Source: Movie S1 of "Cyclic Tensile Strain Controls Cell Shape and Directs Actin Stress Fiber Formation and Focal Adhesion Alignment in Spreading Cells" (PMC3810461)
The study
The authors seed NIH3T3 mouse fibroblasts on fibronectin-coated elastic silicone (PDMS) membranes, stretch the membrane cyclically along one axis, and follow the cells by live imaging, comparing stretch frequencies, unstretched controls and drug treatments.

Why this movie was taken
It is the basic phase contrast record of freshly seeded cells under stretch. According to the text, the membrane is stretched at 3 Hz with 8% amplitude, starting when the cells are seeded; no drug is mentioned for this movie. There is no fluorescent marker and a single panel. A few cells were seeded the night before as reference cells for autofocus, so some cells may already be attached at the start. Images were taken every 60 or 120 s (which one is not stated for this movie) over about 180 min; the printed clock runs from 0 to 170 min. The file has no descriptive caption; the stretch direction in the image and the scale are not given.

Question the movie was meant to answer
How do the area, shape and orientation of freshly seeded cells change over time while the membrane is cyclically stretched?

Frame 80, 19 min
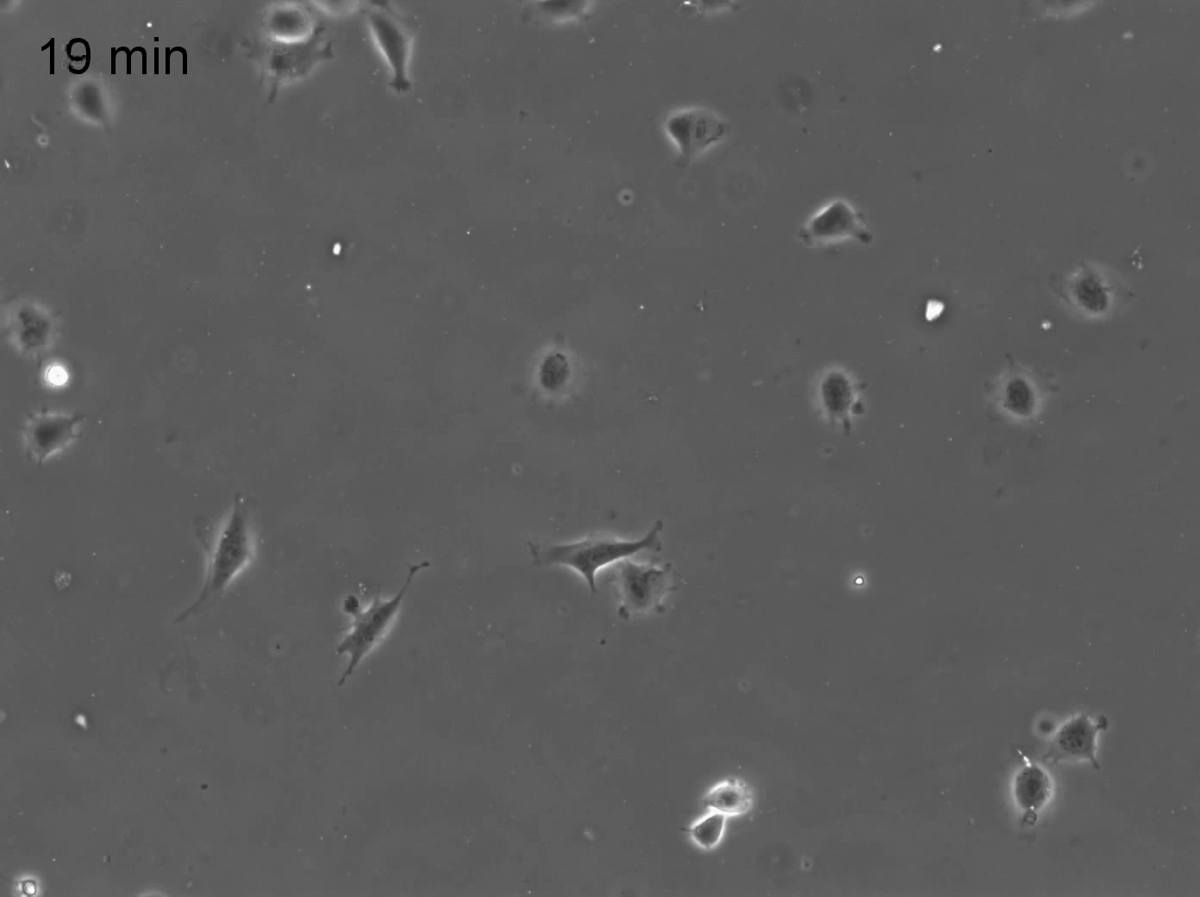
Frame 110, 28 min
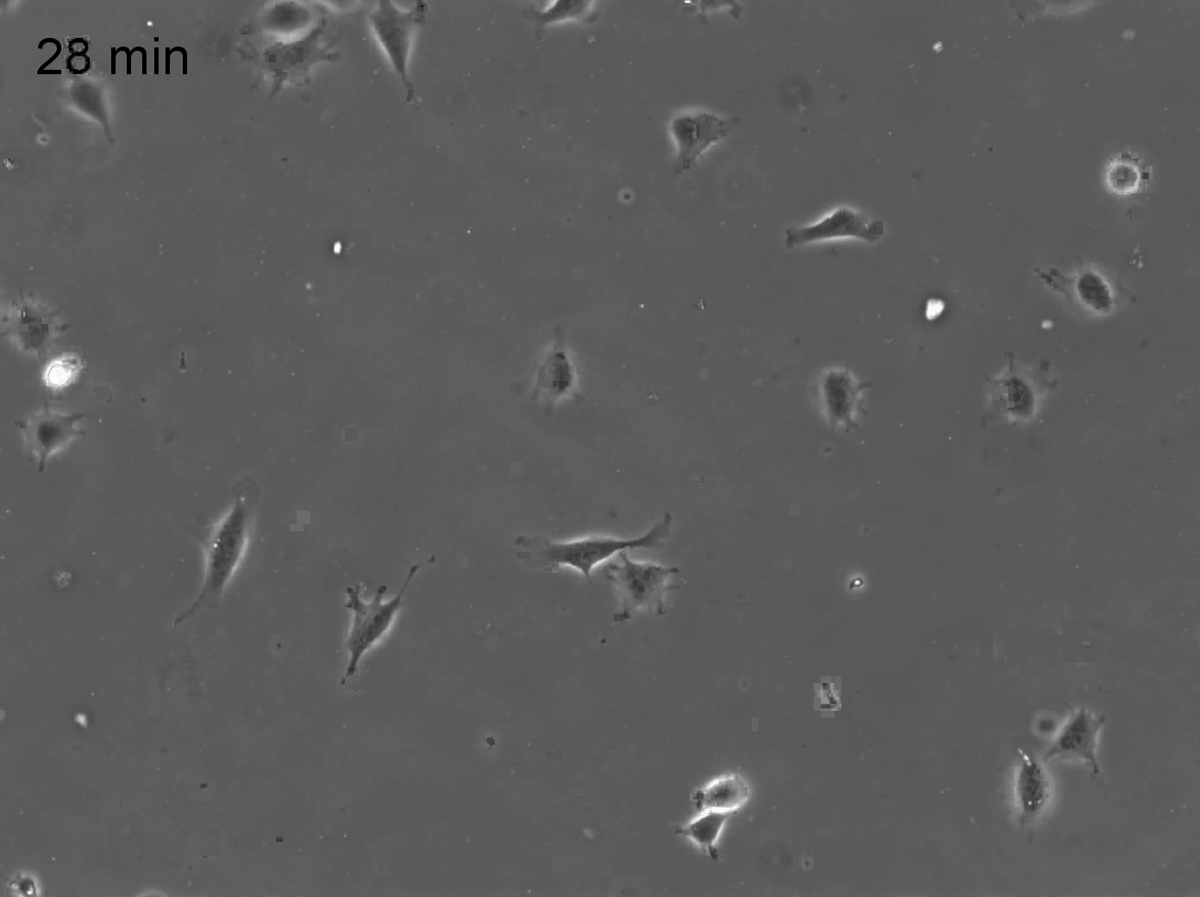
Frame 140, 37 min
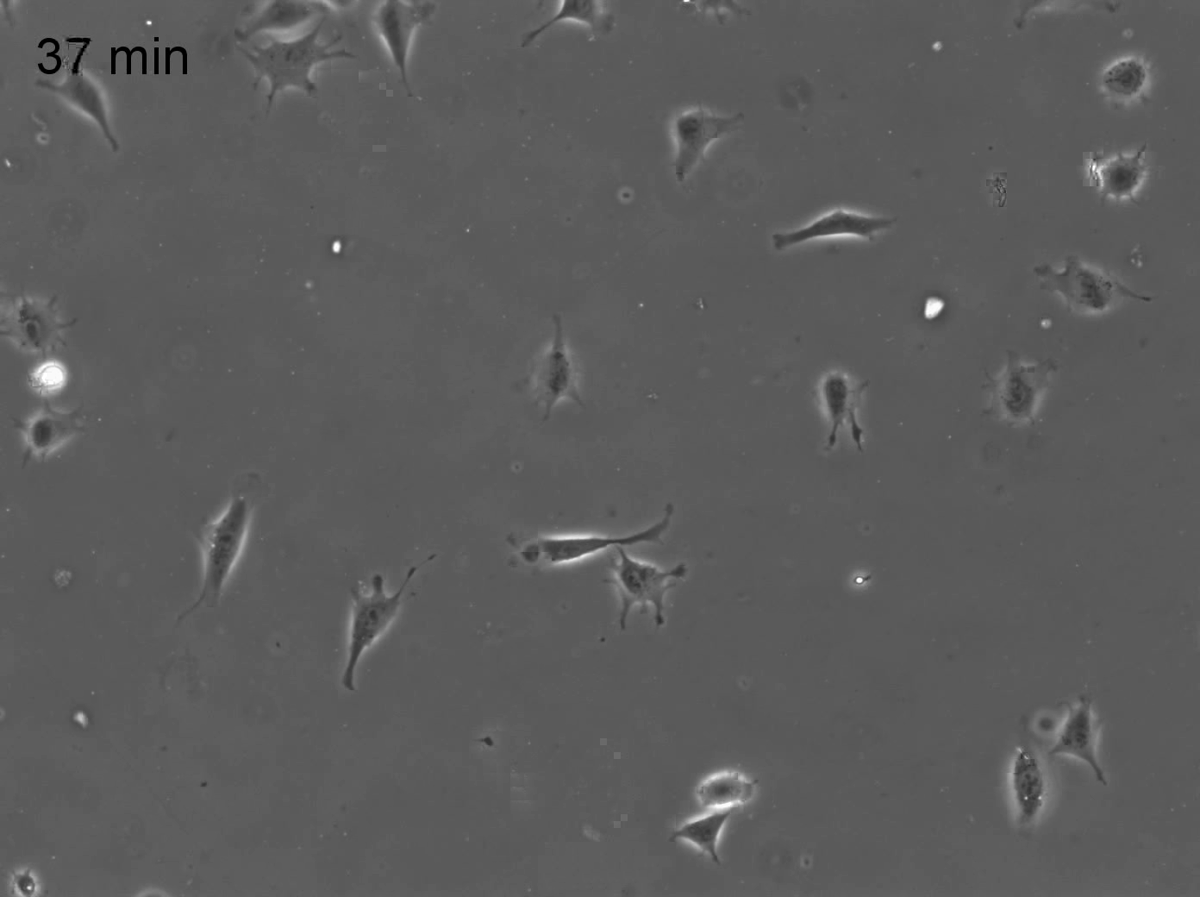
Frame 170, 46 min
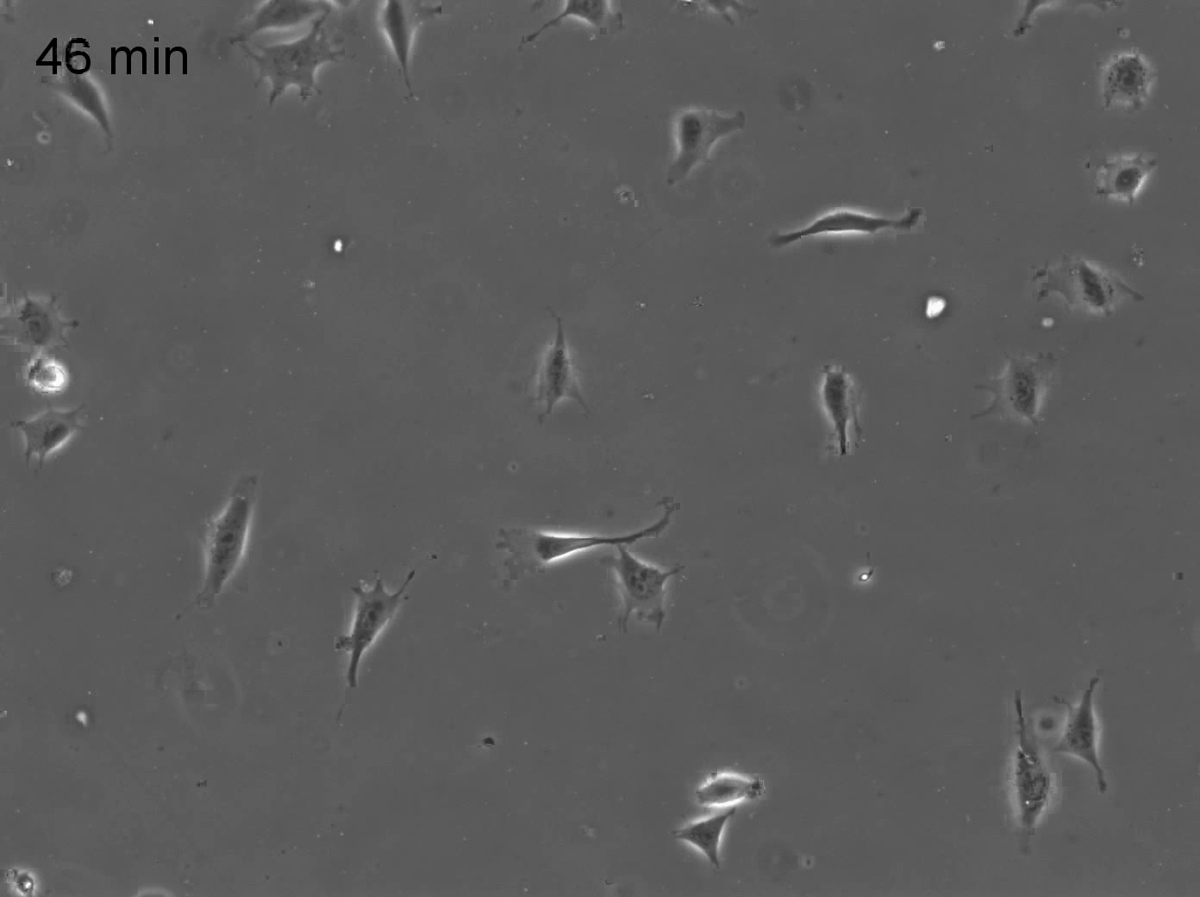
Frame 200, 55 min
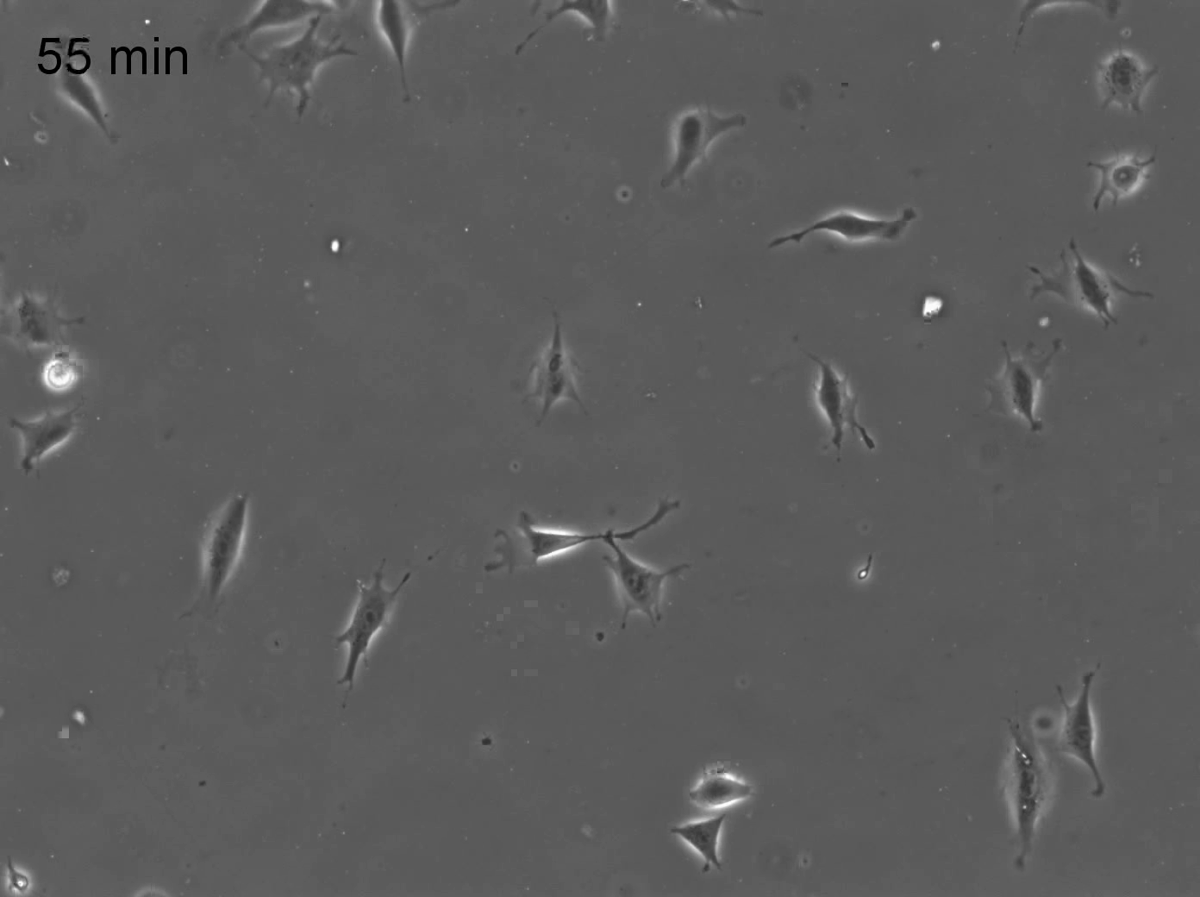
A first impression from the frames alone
A subcellular particle lands, then grows and loses a thin dark-tipped process like a living cell fragment. Seen: a bright object far smaller than any newcomer appears by 14 min and stays attached. From about 34 min it shows a dark nub, first roughly along the stretch axis. By 44-46 min this is a thin process pointing across that axis, and it has a dark tip by 52-60 min. It is ragged at 80 min and compact again by 100 min. The particle also seems to shift slightly in the direction of the process relative to the static defocused mark. The other two persistent bright specks do nothing similar. Established: anucleate fibroblast fragments can protrude and move on their own. Inference: this may be a fragment shed during trypsinization or blebbing. If so, it is a natural minimal system for asking whether stretch-guided protrusion needs a nucleus or a whole-cell actin network. The notes do not mention it.

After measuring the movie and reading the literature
A tiny, probably living scrap lands and moves
One speck much smaller than a cell settles on the stretched rubber sheet, grows a thin arm that slowly swings round, creeps in roughly the direction the arm points and rounds up again, as a living scrap of a cell would; its lack of a nucleus and any response to the stretch are untested.

This rests on one object in one movie, without a label or an unstretched phase movie. Whether it lacks a nucleus, and whether stretch affects it, cannot be tested here.

What is seen is real. Nothing is at the site in frames 57-59. A small bright body is some 35-40 px away in frames 60-61 and settled in frame 62, about 14 min on the clock. It measures about 10 px against 34-36 px for a rounded newcomer, a few per cent of the volume.

It then behaves like a miniature spreading cell. From 21 to 30 min its bright core shrinks and a flat dark lobe shows down and to the left. The lobe goes; a dark nub appears on the right at 33-40 min, lengthens and swings to about 70 degrees by 52-58 min, with a dark bulb at its tip. Shorter points follow at the top and then on the left, and by 160 min it is round. The ragged look at 80 min is compression blocking; the main shapes recur in cleanly refreshed frames.

Against two inert specks, whose separation varies by less than 0.8 px, the body moves up to 18 px, in roughly the direction its process points; a third speck stays put. I first read this as a body following its arm. A lag test went against that: the arm angle matches earlier displacement (0.86) better than later displacement (0.55), and the shuffled-time test is only suggestive. So active shape change is well supported, traction by the arm is not, and a late pull by the neighbouring cell, though no thread is visible, remains possible.

The best reading is a living cell fragment, probably without a normal nucleus because of its size. That is inference: an apoptotic body, a fragment with some DNA, or a foreign cell is not excluded. Stretch-guided protrusion is not supported: the process lies near the presumed stretch axis early and late and passes the perpendicular only in transit. The axis is itself inferred. S2 and S3 are single-cell crops.

The source paper's figures show whole cells and cell averages, including protrusion counts in Figs 2E and S3B, and no fragment; the text passages read do not mention one. The nearest known result I opened is the motile blebbisome, also shed by mouse embryonic fibroblasts (PMC11906356); moving keratocyte fragments are older still (PMC5206284). What is left as new is the setting and the arm-bearing shape of one object: an anecdote worth following only with labels, more fragments and a static control.

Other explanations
1. Inert debris with a caught strand moved by stretch or flow. For: debris drifts by; arm does not lead displacement. Against: stepwise growth, retraction, a new process elsewhere; control specks fixed. About 8%.
2. Codec or focus artefact. For: blocking at frames 62-67, 86-102, 218-222. Against: clean frames (104-112, 128-136, 200-210, 224-228, 240) show the same structures. Under 2%.
3. Apoptotic body or dying small cell. For: very refractile, rounds at the end. Against: adhesion, flattening and displacement for over 2 h. An adhesive apoptotic fragment would still be a cell fragment; about 10%.
4. Foreign organism, blood cell or platelet from serum. For: size. Against: nothing alike was recognised in the field, though no systematic count was possible. About 8%.
5. Pulled by an invisible fibre of the cell above. For: the large upward step is toward that cell, whose tail reaches it by 170 min; displacement precedes arm turning. Against: early motion was down-left, late motion leftward; no thread visible except a faint short line on its left in frames 224-234. About 15% as a contributor to the late step.

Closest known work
Nearest: PMC11906356 (passages opened), blebbisomes: vesicles lacking a definable nucleus, average 10 um, released by mouse embryonic fibroblasts among others and motile independently of cells. Same: small, motile, fibroblast source possible. Differs: larger, defined by vigorous blebbing rather than one thin dark-tipped arm; no cyclic stretch in the passages read. Left as new: only the setting (3 Hz stretch) and the arm-bearing shape of one unlabelled object.
PMC12540046 (opened): commentary on it.
PMC5206284 (passages opened): cites Verkhovsky 1999; lamellipodial fragments without a cell body, stationary or moving. Differs: keratocyte, crescent shape, staurosporine-made.
PMC7500557 (passages opened): REF52 cytoplasts; cites Goldman 1973 and Graham 2018 (neither opened) for nucleus-free polarity and 2D migration. Differs: whole cytoplasts, mechanics.
PMC4552846 (abstract only): anucleate fragments of Dictyostelium and leukocytes bleb.
Searches on stretch with fragments or enucleated cells gave no paper on anucleate fragments under cyclic stretch; these few searches prove little.

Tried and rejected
'The body follows its arm' was my first claim; the lag test went against it, so it is narrowed to 'moves in roughly the direction the arm points'. First crop centre (858,662) and first control positions were wrong; redone. Patch phase correlation failed in some frames (jumps of tens of px), so drift was corrected by two tracked specks. A fixed dark-pixel count did not separate the object from the controls (codec blocks and passing debris) and was replaced by a halo-subtracted angular profile. A survey of small bright objects mixed in intracellular granules and gives no frequency. Of the small late objects checked, two appear only in the last frame and one is a body still round at the end.

